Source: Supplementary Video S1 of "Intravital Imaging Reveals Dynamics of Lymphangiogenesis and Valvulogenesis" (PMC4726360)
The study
The authors image newly formed lymphatic vessels and their valves in the corneas of living, anaesthetised adult mice. The mice are Prox-1-GFP hybrids (FVB/N crossed with C57BL/6), whose pigmented iris blocks the GFP signal from the lens. Vessel growth is induced by sutures, VEGF-C pellets or corneal transplantation.

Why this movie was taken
It is a short time-lapse of the middle of one lymphatic branch, to look at individual endothelial cells in a living vessel. Green is Prox-1-GFP, which labels lymphatic endothelial cells. Single panel, Axio Zoom.V16 microscope, FITC excitation. The paper gives one image per 10 s, 13 images in 120 s, played in about 4 s; this file has 14 frames, and the reason for the extra one is not known. No clock or scale bar is visible in the frames shown. In the first and last frames a dashed white box marks the region of interest and magenta arrows mark two endothelial stalk cells. The inducing model is probably transplantation, but this and the day are not stated for this movie.

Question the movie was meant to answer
What, if anything, do individual endothelial cells within a lymphatic branch do over two minutes?

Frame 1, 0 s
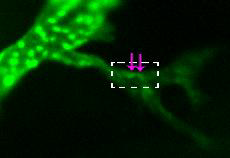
The cornea normally has no lymphatic vessels, which helps keep it clear and immunologically quiet, but injury or grafting can draw sprouts in from the limbus. Work in other settings shows that VEGF-C, mainly through VEGFR-3, drives lymphatic endothelial cells to divide, migrate and sprout. By analogy with blood vessels, tip cells are said to probe ahead while stalk cells form the tube behind them, but that scheme is not fully established for lymphatics: in one mouse corneal model, dividing cells were more frequent at sprout ends than along the stalk (PMC9856498). The finished vessels drain fluid and carry antigen-presenting cells toward lymph nodes, a route to graft rejection. Prox-1 is the transcription factor that maintains lymphatic identity, so GFP marks these endothelial cells rather than their contents, and neither flow nor junctions can be seen directly.

Here a broad trunk, its wall studded with bright spots that are probably endothelial nuclei or cell bodies, gives off a slender branch that divides farther out around a GFP-poor gap. The branch is dimmer, probably because fewer cells overlap there, although depth, focus or lower reporter expression could contribute. Midway along it, the two marked stalk cells lie almost end to end as faint, elongated signals, as expected in a narrow tube. The movie asks whether such cells shift within an established branch over two minutes, far too short for much vessel growth. This single frame gives their starting positions, not their motion.

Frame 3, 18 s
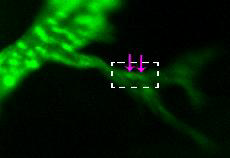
The branch keeps its course and forks, and the trunk's endothelial cells keep their neighbours, so the vessel shows no growth or rearrangement over these 18 s. The trunk's spots do lengthen into parallel streaks by 18 s, having been compact at 9 s, but cells all over the wall smear in the same direction. That fits the living eye moving during the exposure, probably with breathing, better than endothelial cells all stretching at once.

In the branch, the authors' markers on the two stalk cells sit slightly farther apart, mostly between 9 and 18 s. The cells may be starting to separate, but their faint signals are smeared in this frame too, so the shift is not yet secure. Endothelial cells in other settings typically crawl micrometres to tens of micrometres per hour, so a real shift this quick would more likely involve local stretching or bending of the wall than crawling. A lasting gap in sharper frames would support true separation.

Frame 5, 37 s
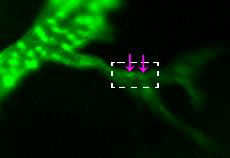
The authors now mark the two stalk cells as farther apart, but the cells' own GFP does not yet show a secure separation. Between 18 and 28 s the outer cell's marker moves outward along the branch while the inner one stays put, and both hold to 37 s. The GFP peaks beneath them, however, keep nearly the same spacing from 18 to 37 s, about one-fifth wider than at 0 s, and the outer cell is at its faintest, so its centre is hard to place. The stretch between them is only slightly dimmer than the outer cell, much as at the start. The trunk's cells sharpen at 28 s but are smeared again by 37 s, nearly as much as at 18 s, so this is not a clearer view of the wall.

The trunk and fork keep their layout, with no sign of growth. A small local stretch of the wall, or a nucleus or cell body shifting within a cell, remains possible. So does a tilt or focus change, or continued smearing of two faint neighbours, and the case for separation is no stronger than before. Even a clear GFP-poor stretch would not have to be a break in the endothelium, since thin cell margins could still be joined there.

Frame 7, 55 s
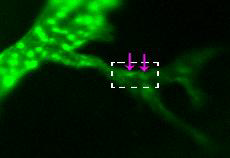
The two stalk cells' GFP signals now draw visibly apart, the first widening seen in the cells themselves as well as in the markers. Their peaks are about 40% farther apart than at 0 s, up from about one-fifth at 37 s, with most of the increase by 46 s. The outer cell's signal moves more, outward along the branch, while the inner one moves little. By 55 s the stretch between them is dimmer than in any earlier frame, and the outer cell has become easier to separate from its partner.

The trunk's cells, smeared at 46 s, are more compact again by 55 s and keep their neighbours, which supports eye motion rather than cell stretching. A few remain rod-like, but this view is less sharp than at 0 s, so some rods may be adjacent cells run together. At the fork, signal that was diffuse is beginning to gather into spots while the fork's outline stays put. That clearing around the marked pair raises the chance that the branch is coming into focus or tilting. A nucleus or cell body sliding, or the thin wall between the cells yielding, would also fit, and neither requires the cells to detach.

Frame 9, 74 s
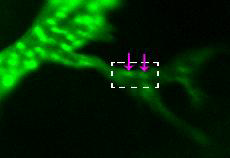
The two stalk cells continue to separate gradually: their GFP peaks are now about 55% farther apart than at 0 s, with most of this interval's step by 65 s. The authors' markers show less, holding to 65 s and widening slightly by 74 s as the inner one moves a little toward the trunk. The inner cell's GFP also edges that way, so the separation no longer looks purely one-sided. Part of that step is not its own, because most trunk cells shift the same way by about half as much, as eye motion would produce.

The dimmer stretch between the pair outlasts another bout of smearing at 65 s, which strengthens the case for a lasting change in where their GFP lies. A steady widening could come from a slowly yielding wall or from cell bodies sliding within it, but a slow tilt or focus drift would look much the same. One of the fork's spots also keeps brightening against a steady surround, as a focus drift would predict. The stable trunk and fork outline give no sign of vessel growth, and GFP cannot show whether the cells' margins remain joined.

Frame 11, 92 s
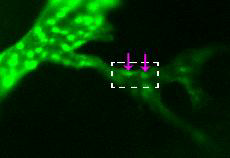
The two stalk cells are now the best-resolved pair so far, each a compact spot with dimmer wall between, because GFP in this part of the vessel has come into sharper view. The outer cell's peak gains about a quarter in brightness within 18 s. A spot at the fork gains about a fifth, and cells along the trunk's edge beside the branch sharpen too. The fork's total signal barely changes, so its GFP looks redistributed rather than newly made. That is most simply a change in focus or tilt, and it affects several cells at once.

The authors' markers widen between 74 and 83 s, then hold to 92 s, and the GFP peaks reach about 70% more than their starting distance. In this interval the outer cell's signal supplies most of the step, outward along the branch, while the inner cell's GFP peak hardly moves despite its marker stepping toward the trunk. Since the outer cell is also the one sharpening most, its shift may partly be a different part of the cell, or another cell body, becoming visible. A yielding wall or sliding cell body still fits, with no sign of growth or rearrangement. Some rod-like trunk signals now resolve into a spot with a smaller neighbour or tail, so they may be adjacent cells.

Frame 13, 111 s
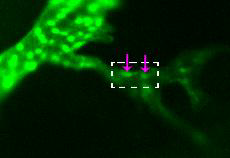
The two stalk cells stay apart, and the inner one's signal now spreads farther toward the trunk. The authors' markers keep their spacing to 102 s, then widen by 111 s because only the inner marker shifts along the branch. The GFP peaks widen less, to nearly 80% more than at 0 s. Both cells also move a little across the branch, but the trunk's cells make a similar shift, so that part is probably eye motion.

The trunk's cells move only slightly along the branch, so the rest of the inner step is harder to blame on whole-eye movement. However, the inner signal lengthens rather than moving as a spot, so its centre is uncertain: the cell body may be sliding or stretching, or a dimmer neighbouring part of the wall may be coming into view. The outer cell holds its place along the branch. The fork's spots remain as clear as at 92 s, so the sharper view persists and a small further tilt or focus change is possible. The trunk and fork keep their layout, so any adjustment is local, without visible vessel growth.

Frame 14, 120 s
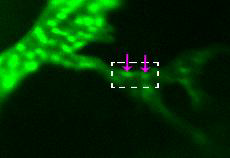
The two stalk cells finish the two minutes apart, with no secure further separation in this last step. The authors' markers hold from 111 to 120 s, and the inner cell keeps its elongated signal with a dimmer stretch before its fainter partner. The outer cell's GFP peak edges outward, but the trunk's cells shift by about half as much in the same direction and the frame is blurrier. The inner cell does not spring back toward its partner, which weakly favours a lasting shift.

Trunk signals that were separate spots at 111 s run together into rods. This supports the earlier caution that some rods are adjacent cells blurred by eye motion.

Overall, the pair goes from nearly end to end to clearly spaced, its GFP peaks ending nearly twice as far apart after a gradual widening rather than one early jump. The outer cell moves more than the inner. The fork's spots, however, also become compact and appear displaced outward by a similar distance while the fork's outline stays put, so the outer shift is not peculiar to the marked pair. That leaves two readings open: a local adjustment of the wall or of cell bodies within it, or a tilt or focus drift that reveals different parts of the endothelium. Neither is vessel growth, and whether the cells' margins stayed joined, or the shift lasts, is unknown.

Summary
The vessel is a Prox-1-GFP-labelled lymphatic endothelial tube that has grown into a normally lymphatic-free cornea. Elsewhere, VEGF-C/VEGFR-3 signalling drives such growth by making lymphatic endothelial cells divide, migrate and sprout, and the result is a route for fluid and immune cells. How far the tip-and-stalk scheme of blood vessels applies to lymphatics is unsettled (PMC9856498). Here a densely labelled trunk gives off a dimmer, forked branch. At 0 s two stalk cells in that branch lie almost end to end. Their GFP peaks then separate gradually: about one-fifth wider by 37 s, 40% by 55 s, 70% by 92 s and nearly doubled by 120 s. The authors' markers slightly more than double and run ahead of the GFP early on. The outer cell moves away from the trunk more than the inner one moves toward it, and part of the inner shift is shared by the trunk. From about 55 s the pair, spots at the fork and cells along one trunk edge all become sharper, and by 92 s both marked cells are compact spots. The trunk and fork keep their layout, and trunk cells repeatedly smear together, probably because the eye moves. Local wall yielding or cell-body sliding is possible, but a tilt or focus drift could explain much of the change. There is no visible growth.

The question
The movie answers this only partly. Two neighbouring stalk cells' GFP signals do end farther apart within a branch that keeps its shape, as the 0, 55, 92 and 120 s frames show; 92 s is the clearest. Blur alone is an unlikely cause, because blurring a sharp view of this pair does not bring its peaks closer. Simple sideways movement of the whole eye does not explain it either. But the tissue does not move as one flat sheet: across the branch, the trunk and the distal branch drift in opposite directions to 92 s. The fork's spots sharpen and appear to shift outward along with the outer cell, while the fork's outline does not. Tilt or refocusing, revealing other parts of the endothelium, is therefore a serious alternative to real cell movement. One pair in one focal view cannot separate active migration from wall stretch or refocusing, nor show whether the cells stayed joined. Without a scale bar, no speed can be given.

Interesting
First, the pair's separation builds up over the whole two minutes, with no single early jump. A slowly yielding wall could do this, and so could a slow focus drift. Confidence in a mechanical cause is low. Fast z-stacks with junction and nuclear labels, before and after laser-cutting the wall, would test it.

Second, compact spots appear beside the GFP-poor gap at the fork where signal was diffuse at 0 s. The clearer one gains about half in peak brightness by 111 s while the fork's average signal stays level. That points to endothelial nuclei or cell bodies coming into focus rather than new GFP. I am confident of the change and fairly confident of that reading, which weakens the separation result. Volumetric tracking would separate the two.

Third, a short, dim projection leaves the trunk beyond the branch and persists throughout; in the sharper frames from 92 to 111 s it looks two-lobed. It could be young or regressing sprouts, or a branch leaving the focal plane. Its presence is fairly certain, its identity is not. Imaging it in depth over days, with and without VEGFR-3 blockade, would tell.

